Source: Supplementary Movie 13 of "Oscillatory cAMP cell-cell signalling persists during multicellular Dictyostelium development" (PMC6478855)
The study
Starving Dictyostelium discoideum amoebae aggregate, form mounds and then migrating slugs. The authors use a FRET reporter of intracellular cAMP to measure signalling directly at these stages.

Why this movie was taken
It is one of the slug-stage recordings, here of a slug migrating on top of agar under oil rather than confined. The cells express an Epac1-based cAMP sensor, probably in the wild-type Ax2 background and under the actin 15 promoter (not stated for this movie). It is a single-panel ratio movie: emission at 465 nm divided by emission at 525 nm, with a higher ratio meaning more cAMP. The frames are greyscale with no colour key; brighter presumably means a higher ratio. Background grain is not cell signal. Frames are 30 s apart, about 110 min in total, 20x objective; no clock, scale bar or labels are printed.

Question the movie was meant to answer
Does the cAMP signal change over time in a slug migrating on agar, and if so where in the slug and with what timing?

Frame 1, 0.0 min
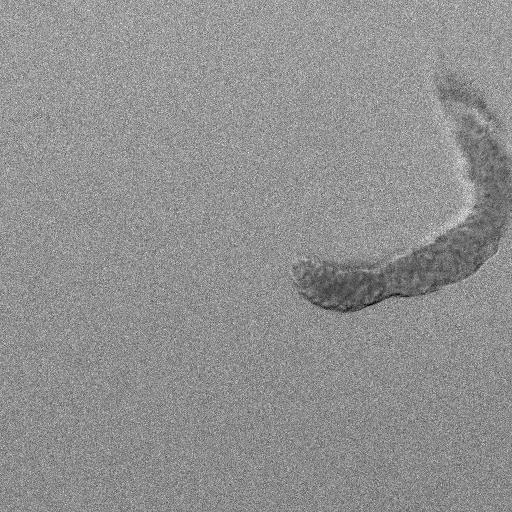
A Dictyostelium slug is a migrating community of thousands of formerly solitary amoebae held inside a slime sheath. Known work places prestalk cells at the front, with a tip that organises movement, and mostly prespore cells behind. In aggregating cells, extracellular cAMP binds cAR receptors and activates adenylyl cyclase A; the cells secrete new cAMP, then adapt while phosphodiesterases clear it, so excitation passes from cell to cell as waves that guide chemotaxis. Whether slug cells still use such waves is what this recording probes. When cAMP binds the Epac1 sensor, the sensor opens and loses FRET, raising the 465/525 ratio, so a passing wave should appear as a brief brightening that travels through the tissue.

The slug is now long and strongly curved, suggesting that it has been turning, although one frame cannot show its direction; the blunt, free end is probably the tip. The segment between this end and a narrow neck has the lowest ratio in the slug, and the body behind the neck is slightly higher. No bright band stands out, so no pulse is under way at this instant, but one frame cannot tell whether the low front is a standing difference between cell types or the trough between two pulses. The bright rim along the inner bend is probably an edge effect of the ratio rather than cAMP-rich cells, and the empty agar gives no cAMP baseline.

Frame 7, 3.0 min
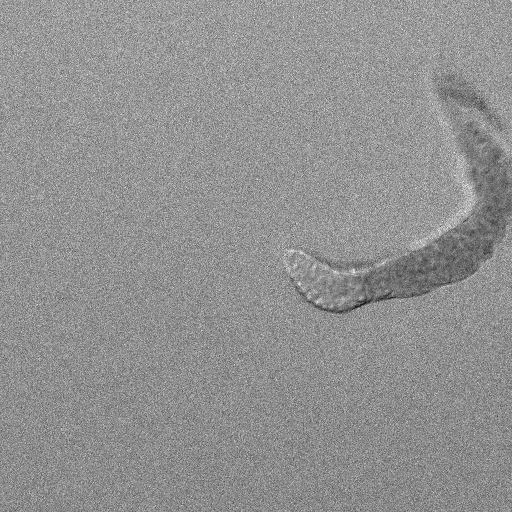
The tip cells have started a cAMP rise that spreads rearward. The ratio reaches half of its climb at the tip by about 1.4 min, in the middle of the front segment by about 2 min, and at the neck just before 3 min, so the front crosses roughly two slug widths in a minute and a half. The body behind is still low, so the boundary is fairly sharp. This order fits relay, in which tip cells fire, secrete cAMP, and the cells behind respond through cAR receptors and adenylyl cyclase. A tip that changes height could alter the ratio, but a front advancing from tip to neck is harder to explain that way. The firing cells have not yet dimmed, so adaptation and cAMP clearance are not visible here.

The front rises from well below the body's ratio to well above it, so its low starting state was a phase of signalling and not a fixed property of these cells. The same end moves forward and bends inward, supporting its identity as the leading tip.

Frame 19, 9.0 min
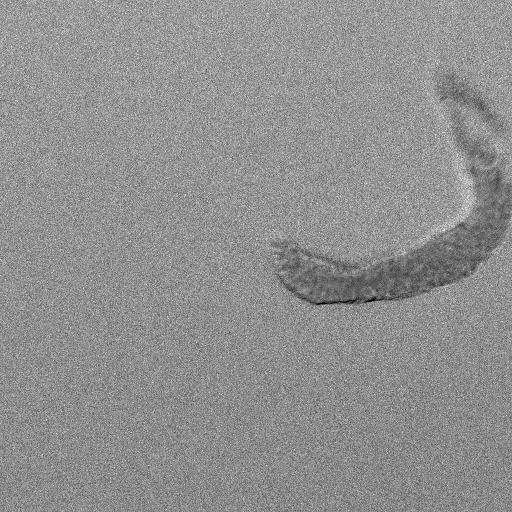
The front cells have switched their cAMP signal off, completing a pulse, and the switch-off travels from tip to body. Their ratio stayed high from 3 to about 7 min, then fell at the tip near 7.6 min, in the front segment near 8 min, at the neck near 8.3 min, and in the body up to about five slug widths behind the tip between 8.5 and 9 min. Probably the receptors and adenylyl cyclase adapted while phosphodiesterases cleared the cAMP, although the sensor shows only the net fall. The front was active for roughly 7 min, with a long plateau.

The sharp boundary at the neck hardly advanced after 3 min, yet the body behind it rose slowly from about 3.5 min, by roughly a fifth of the front's rise, peaked near 7 to 8 min and then fell in its turn. Excitation therefore seems to pass rearward in a much weakened form and is lost before the far rear. A tip that merely lifted should not lower the ratio of the body after a delay that grows with distance.

By 9 min the cells around the neck are the darkest in the slug, so a dark trough follows the pulse; the low front at 0 min may have been the same kind of aftermath. The tip kept moving forward modestly through both phases, and the neck filled out, so advance does not require continuously high cAMP in the front.

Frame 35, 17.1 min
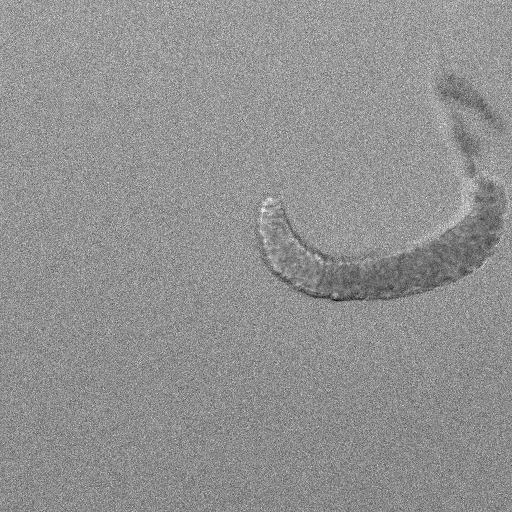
The front cells have raised their cAMP again. Their ratio begins to recover from about 10.5 min and is clearly higher by 13 min, roughly 10 min after the first rise, then stays high through 17 min. This repeat supports episodic signalling in the front, though two rises do not establish a period. The rise is slower and less sharply ordered than the first, but the tip cells still tend to lead: they reach half of their climb near 11.4 min and the cells at the boundary near 12.2 min.

The high-ratio zone again stops at a fairly sharp boundary, and the body behind stays low with no clear rise of its own. That boundary shifts slowly forward with the tissue instead of sweeping rearward, so it probably marks cells with different signalling ability, perhaps near the prestalk–prespore border. This second rise therefore gives no sign of relay into the body. Because the tip also reshapes, tissue height or focus could contribute to the change.

The tip extends and curls further inward while the rounded rear draws away from the trailing material, probably collapsed sheath with some left-behind cells. The front therefore advances during this high-cAMP phase too.

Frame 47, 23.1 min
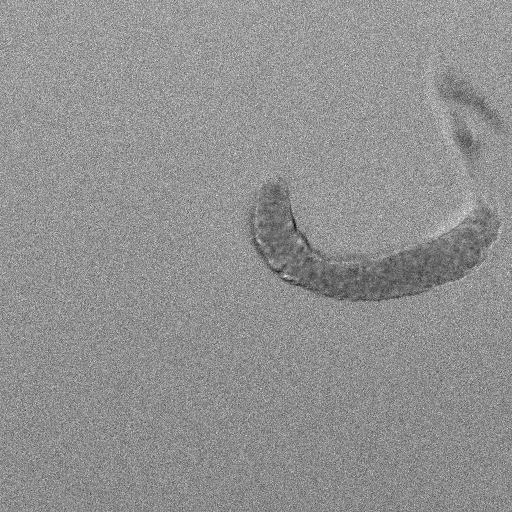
The front cells switch their signal off a second time, and a dark trough runs from the tip into the body. The ratio stays high to about 21.5 min, falls at the tip near 22.1 min, through the front segment near 22.4 to 22.7 min, and in the body, as far as about five slug widths behind the tip, between 23.1 and 23.4 min. The body's fall is about a third as deep as the front's, and the cells nearest the rear end change least. If this is cAMP, production has dropped below breakdown in sequence from tip to rear. The high phase lasted roughly 10 min, much longer than the cAMP pulses of aggregating cells, and no bright band preceded the trough in the body. Cells behind the boundary therefore seem to hold a low cAMP level that depends partly on what arrives from the front.

The tip also loses its crisp flecks and its end blurs as the ratio falls, so the tip may have lifted or tilted, changing the two emission channels unequally. Posture could exaggerate the change at the tip, but it does not easily explain a fall that reaches the body about a minute later.

The slug keeps migrating: its tip extends and its rear pulls further from the trail.

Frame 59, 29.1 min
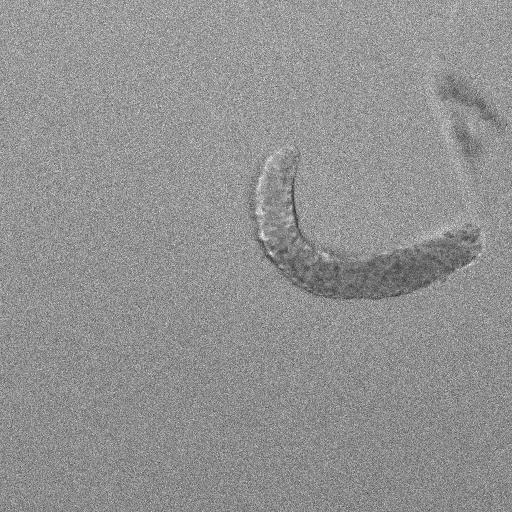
The front cells raise their ratio for a third time. They are lowest near 23.6 to 24 min, brighten from about 24.5 to 25 min, pass halfway near 26 min and are clearly above the body from the tip into the bend by 29 min. Onsets near 1, 10.5 and 25 min make this a recurrent front state with unequal gaps. The climb takes about 5 min, much slower than the fall, and no clear order of spread can be read along the front. Slow production against continuing breakdown could give this shape.

The body also dips to its minimum just after 23.5 min and recovers by about 26 min, to roughly its earlier low level. Its recovery is brief and small and does not lag behind the front's, so the body shares the trough but does not go on to a high phase of its own. The signal grades off around the bend, which again argues that only an anterior population fully responds.

The tip's outline is still ragged while the ratio first climbs and sharpens only later, so settling of the tip toward the agar could add to the change but does not match its timing well.

The tip cells advance and the front grows longer and slimmer, while the rear cells pull forward into a narrower, ragged end. Both ends move by similar distances while only the front has a raised ratio, so the rear cells need no strong cAMP pulse to keep up.

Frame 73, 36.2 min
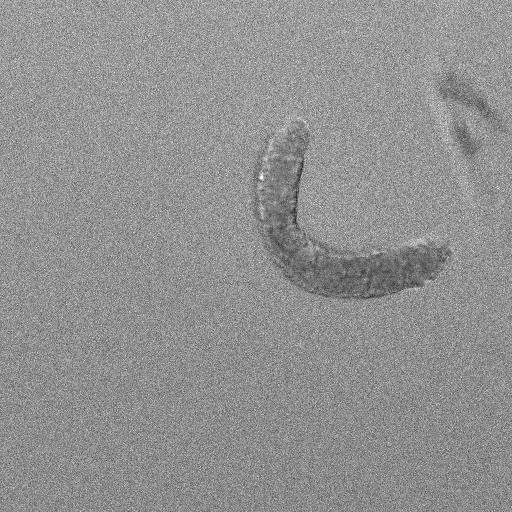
The front cells end their third high-ratio phase abruptly: they remain brighter than the body to about 35.5 min, then by 36 min are falling along the whole front, and the fall is halfway everywhere within a few seconds of 35.9 min. No dark front can be followed from tip to bend, so this is a near-simultaneous change, unlike the tip-first fall at 22 to 23 min. If it reports cAMP, breakdown must have outpaced synthesis across the front within about a minute. The body dips slightly at the same moment.

During the plateau before this, the high zone's rear edge had crept backward: tissue just behind the bend brightened slowly between about 29 and 34 min, over one to two slug widths. That is far slower than a relayed pulse, and could reflect cAMP accumulating and spreading behind a front that stays on for about 10 min. The rear body received no bright band.

Unlike the fall at 23 min, the front keeps its outer flecks and fairly clear edges, which somewhat weakens tip lifting as the explanation, though a height or tilt change remains possible. The three high phases end near 8, 22.5 and 36 min, spaced by roughly 14 min, so a slow rhythm is plausible.

Tip and rear cells advance by similar distances, so migration continues without a strong cAMP wave in the rear.

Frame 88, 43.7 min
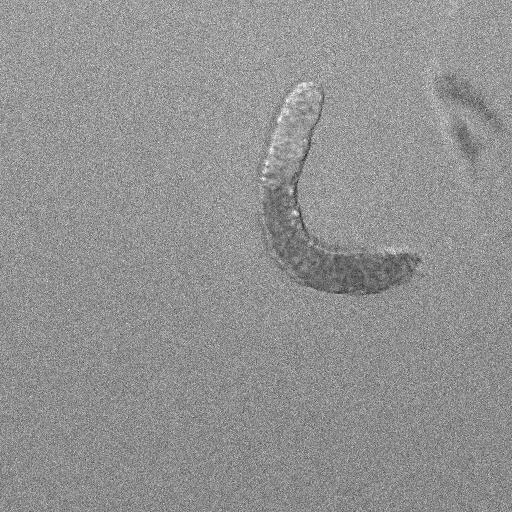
The front cells raise their ratio for a fourth time. They reach their lowest near 37 min, begin to brighten by about 38 min, are clearly rising by 40 min and climb on until the front third stands clearly above the body at 43.7 min. They brighten broadly together, with no front that can be followed from the tip, and the cells just behind the front are among the first to begin.

This onset comes about 13 to 14 min after the third, close to the previous gap, so the slow rhythm gains support. The edge of the high-ratio zone sharpens in place and the cells behind it stay low. That argues again for an anterior population with its own response, perhaps the prestalk zone, rather than a strong relay along the slug.

Tip posture is still a rival explanation: the tip end was blurred by about 38 min and became crisp as the ratio rose. The tip also advances faster once the rise is under way, as would a lifted tip settling onto the agar, while the rear cells move up fairly steadily without a visible rise.

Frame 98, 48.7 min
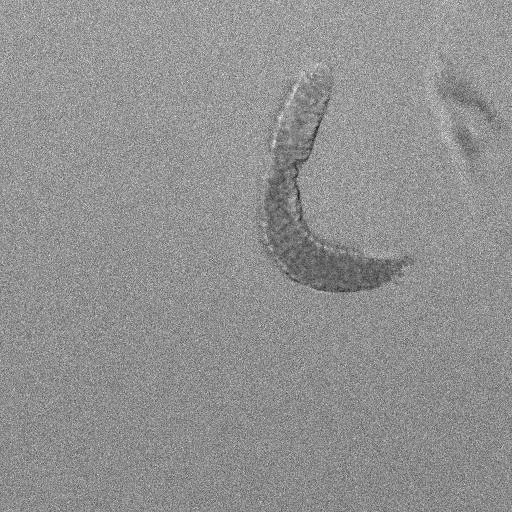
The front cells are ending their fourth high-ratio phase. They stay well above the body through about 47.5 min, as the edge of the high zone softens, then begin a steep drop and by 48.7 min have lost roughly half of their excess over the body. The drop is near-simultaneous from the tip to the graded zone behind the front, so no dark front can be followed, and no bright band enters the rear. If this is cAMP, breakdown again overtakes synthesis across the anterior population almost together. This end comes 12 to 13 min after the last, so a slow rhythm of roughly 13 to 14 min still fits.

The fall coincides with a mechanical change: the inner flank acquires an abrupt notch close to the old boundary, and the tip's end blurs again. The front has probably bent, lifted or shifted relative to the body, perhaps quickly enough to distort this frame, so posture remains a rival to cAMP clearance for this fall. The tip advances about twice as far as the rear, lengthening the slug, while the rear cells follow without a visible rise.

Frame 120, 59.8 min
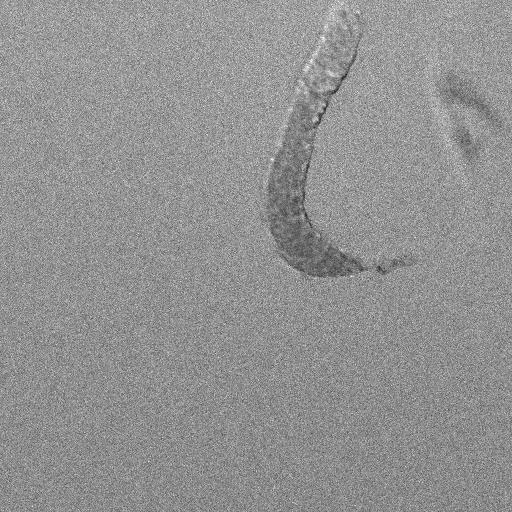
The front cells complete their fourth fall and then switch to a faster rhythm, firing two short pulses in place of one long phase. The anterior ratio is lowest near 49.7 min, climbs steeply from about 50.5 min and peaks near 53 min; by 55 min the front has lost a good part of that rise. A second pulse then climbs from about 56 min, peaks near 58.8 min and is falling again at 59.8 min. The peaks are only about 5.5 min apart, against the 13 to 14 min between earlier phases, and the ratio now dips only partway between them. The tip cells lead each step: the tip dims at 53.6 min while the cells just behind are still bright, and the fall reaches the middle of the front segment about half a minute later, with a similar order at 59.3 to 59.7 min. That pattern fits short waves started at the tip and relayed through the front, with the cells recovering faster than before. Other work found early-aggregation cAMP pulses every 5.6 min and slug cell speed varying every 5.3 min, but no cAMP oscillation in migrating slugs (PMC6345914).

The edge of the high zone moves forward with the tip, staying roughly one front-segment length behind it and close to a step in the slug's outline. This fits an anterior cell population, perhaps prestalk, that is carried along with the tissue, though the step could also mark a change in thickness. The short pulses fade at this edge, and the body's ratio stays low.

The tip advances somewhat farther than the rear, straightening and slimming the slug. The rear tapers and pulls free of a small strand, probably sheath with shed cells.

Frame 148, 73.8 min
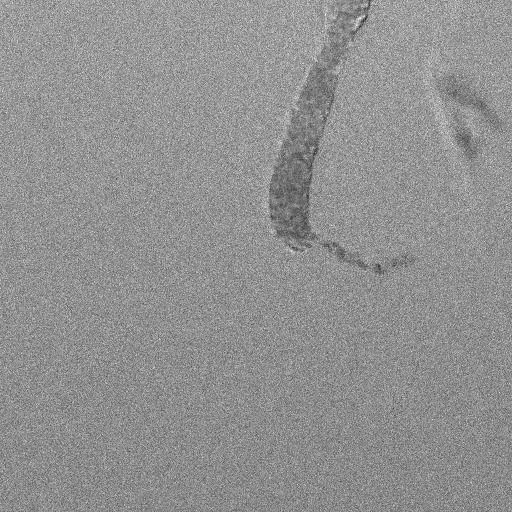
The front cells keep up the fast rhythm. The dip that was under way reaches its low near 61 min, a new pulse peaks near 65 min and falls sharply to a low at 66.8 min, and another peaks near 70.5 min and falls to a low at about 73 min. Successive falls, near 59.5, 66 and 71.5 min, are about 5.5 to 6.5 min apart, so this is a sustained change from the earlier slow phases. The dips are now deeper again, and within the front the change still runs rearward: the rise starting near 61.5 min takes about 2 min to cross the visible front, and each fall takes up to about a minute. The cells just behind the front rise and fall with it by a smaller amount, so the pulses fade into the body, and its rear half shows no clear band.

The tip has left the field by about 61 min, so its posture can no longer be checked. The last fall is still genuine, because the same stretch of tissue, followed forward as it moves, darkens between 71 and 73 min instead of merely leaving the view.

The rear cells round the former bend as the slug straightens. The tapered tail shortens to a blunt, ragged end, leaving a thin strand along its old path, probably collapsed sheath with shed cells. They keep following the front through its high and low phases, so their movement does not depend on a strong cAMP pulse.

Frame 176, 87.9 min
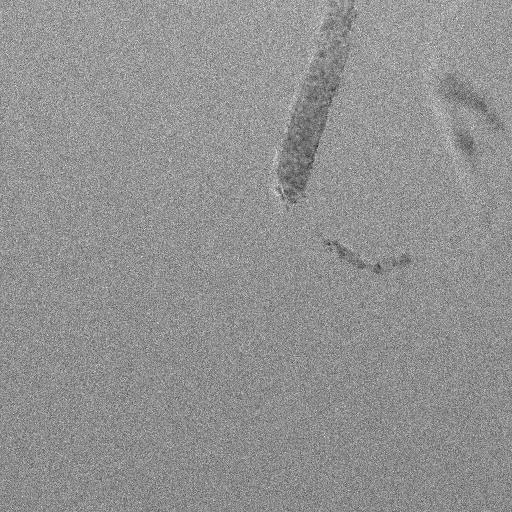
The front lies beyond the field, but its signals still reach the forward part of the visible body. Two weak bright bands pass rearward there: the first peaks at about 75 to 77 min in the most anterior tissue in view and at 78 to 79 min two to three slug widths behind, and the second follows at about 83 to 84 min, after a dark trough near 80 to 82 min that travels the same way. The spacing, about 6 to 7 min, continues the fast rhythm of the front, so these are probably its pulses relayed in weakened form. They move at roughly one slug width per minute and fade before the rear half, probably because prespore cells there respond weakly or because too little cAMP arrives. After about 85 min any further band is too weak to follow in the grain.

The rear half of the body, probably mostly prespore cells, therefore keeps migrating without a detectable pulse. The rear advances by rather more than one slug width, and the body straightens and slims. By about 81 min it has separated clearly from the strand, which stays in place, supporting its identity as abandoned sheath with shed, non-following cells.

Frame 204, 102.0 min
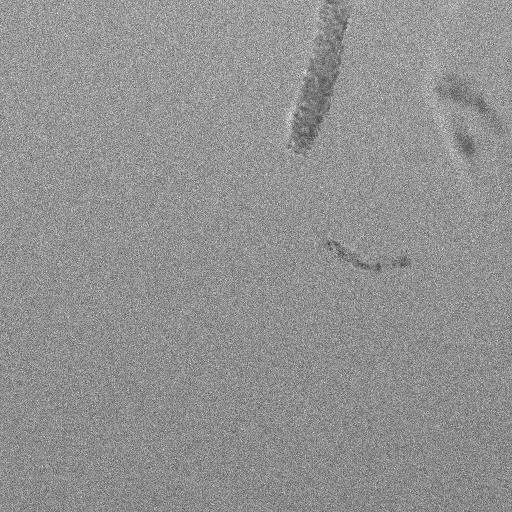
The posterior cells keep migrating at a nearly steady pace, with no bright band passing through them. The rear advances about one and a half slug widths in 14 min without an obvious pause or surge, so whatever timing the front's cAMP phases now have, out of view, it leaves no visible mark on rear movement. This fits rear cells crawling continuously and adhering to the cells ahead, though the ratio cannot show what guides them.

The body's ratio drifts slightly upward, mostly in its more anterior visible part, while the rear end stays darkest. This could be a small real rise in cAMP. However, the visible body also slims, and a thinner tissue would let more background into the ratio, so I would not call it a relayed pulse.

The rear end narrows by about 95 to 97 min and is blunt again by 102 min, probably as trailing cells catch up. The abandoned strand stays put, giving a fixed reference for this movement.

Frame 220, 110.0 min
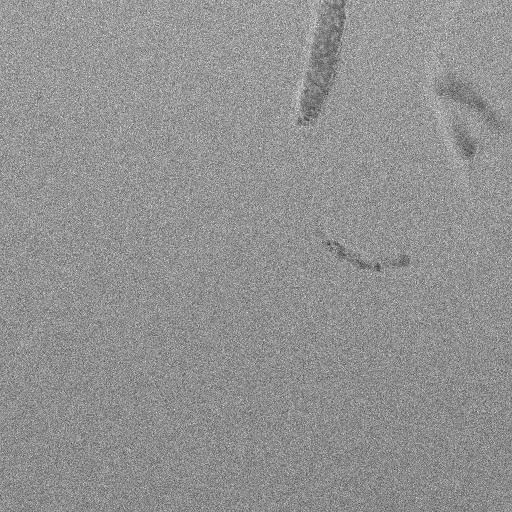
The posterior cells finish the recording still migrating, with no detectable cAMP wave passing through them. Their ratio keeps drifting upward, now at the rear end too, but as a slow, general change and not as a band. The trail left behind earlier does not drift over these minutes, so a change of the whole image is unlikely; a thinner, narrower body that lets more background into the ratio could explain it, as could a slow rise in cAMP. The rear end advances by nearly one slug width in 8 min, close to its earlier pace, and narrows again without leaving a new strand. Its cells probably keep crawling while adhesion and the sheath hold them together. The older strand stays behind as a fixed reference.

Across the movie, the front segment signalled repeatedly: at first in long phases ending about 13 to 14 min apart, then, from about 50 min, in short pulses about 5.5 to 6.5 min apart. Several of these changes began at the tip and spread rearward, and some reached part of the body as weak dips or bands, while the rear body stayed low. The high zone moved with the tissue, which fits an anterior population, perhaps prestalk cells. Tip lifting could add to some of the changes but does not explain their rearward order. Rear cells migrated without a visible relayed pulse, though weak signals cannot be excluded.

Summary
A Dictyostelium slug moves as one tissue: its cells crawl together inside a slime sheath behind an organising tip. Over 110 min this slug curled, straightened and migrated out of view, leaving strands that are probably sheath with shed cells. The Epac1 ratio changed mainly in the front segment, probably prestalk-rich. There it went through four long high phases that ended near 8, 22.5, 36 and 48.5 min, then switched to short pulses that ended near 54, 59.5, 66 and 71.5 min. If these are cAMP changes, synthesis by adenylyl cyclase repeatedly outran breakdown, for about 7–11 min at a time early on and for only a few minutes later. The first rise, the first two falls and most of the short pulses ran from the tip rearward; the falls at 36 and 48.5 min were almost simultaneous. The body, probably mostly prespore cells, followed weakly: it dipped after the falls at 8 and 22.5 min, and faint bands crossed its forward part at 75–84 min. Its rear stayed low apart from a slow upward drift, and its cells advanced throughout. The tip had left the field by about 61 min, so the end of the movie documents only the body.

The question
Yes for the ratio: it changes repeatedly, mostly in the front, low at 0 min, high at 17.1 and 43.7 min, with a fairly sharp boundary behind the high zone. The timing is a slow rhythm of about 13–14 min until about 50 min, then one of about 5.5–6.5 min. Several changes travel from the tip through the front in about half a minute to two minutes and fade behind the boundary; no strong wave crosses the rear through 110.0 min, although weak pulses could be hidden in the grain. The movie alone cannot prove that every change is cAMP, because several falls came with blurring of the tip and the notch at 48.7 min. But rearward order and delayed dips in the body are hard to get from a lifting tip, and the same study's slug confined flat shows ratio waves every 3.5–4.5 min that also run from the tip rearward. Another group saw no cAMP oscillation in migrating slugs with a different sensor (PMC6345914), so the sensor and conditions may matter.

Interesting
The front changes its rhythm abruptly near 50 min, from long plateaus to pulses less than half as far apart. Faster recovery from adaptation, stronger phosphodiesterase activity or a new pacemaker at the tip could cause it; the switch follows the notch at 48.7 min, perhaps by chance. Confidence is high for the timing, low for the cause. Record more slugs with side views of the tip, deflect the tip mechanically, and inhibit phosphodiesterase or adenylyl cyclase.

The front and body behave as signalling compartments joined by a weak link. The boundary travels with the tissue and could mark the prestalk–prespore border or a change in thickness; a fifth to a third of the front's change appears behind it at 8 and 22.5 min. Confidence in the boundary is high, in its identity low. Image the sensor with prestalk and prespore reporters, and compare a cAMP-insensitive Epac1 sensor.

Rear cells advance at a similar pace whether the front fires slowly, quickly or out of view, with no clear pulse of their own. Contact and adhesion may coordinate them instead. Confidence is high for the movement, low for the mechanism. Track single cells in adhesion mutants, and trigger cAMP locally with a photoactivated adenylyl cyclase to see whether movement changes.

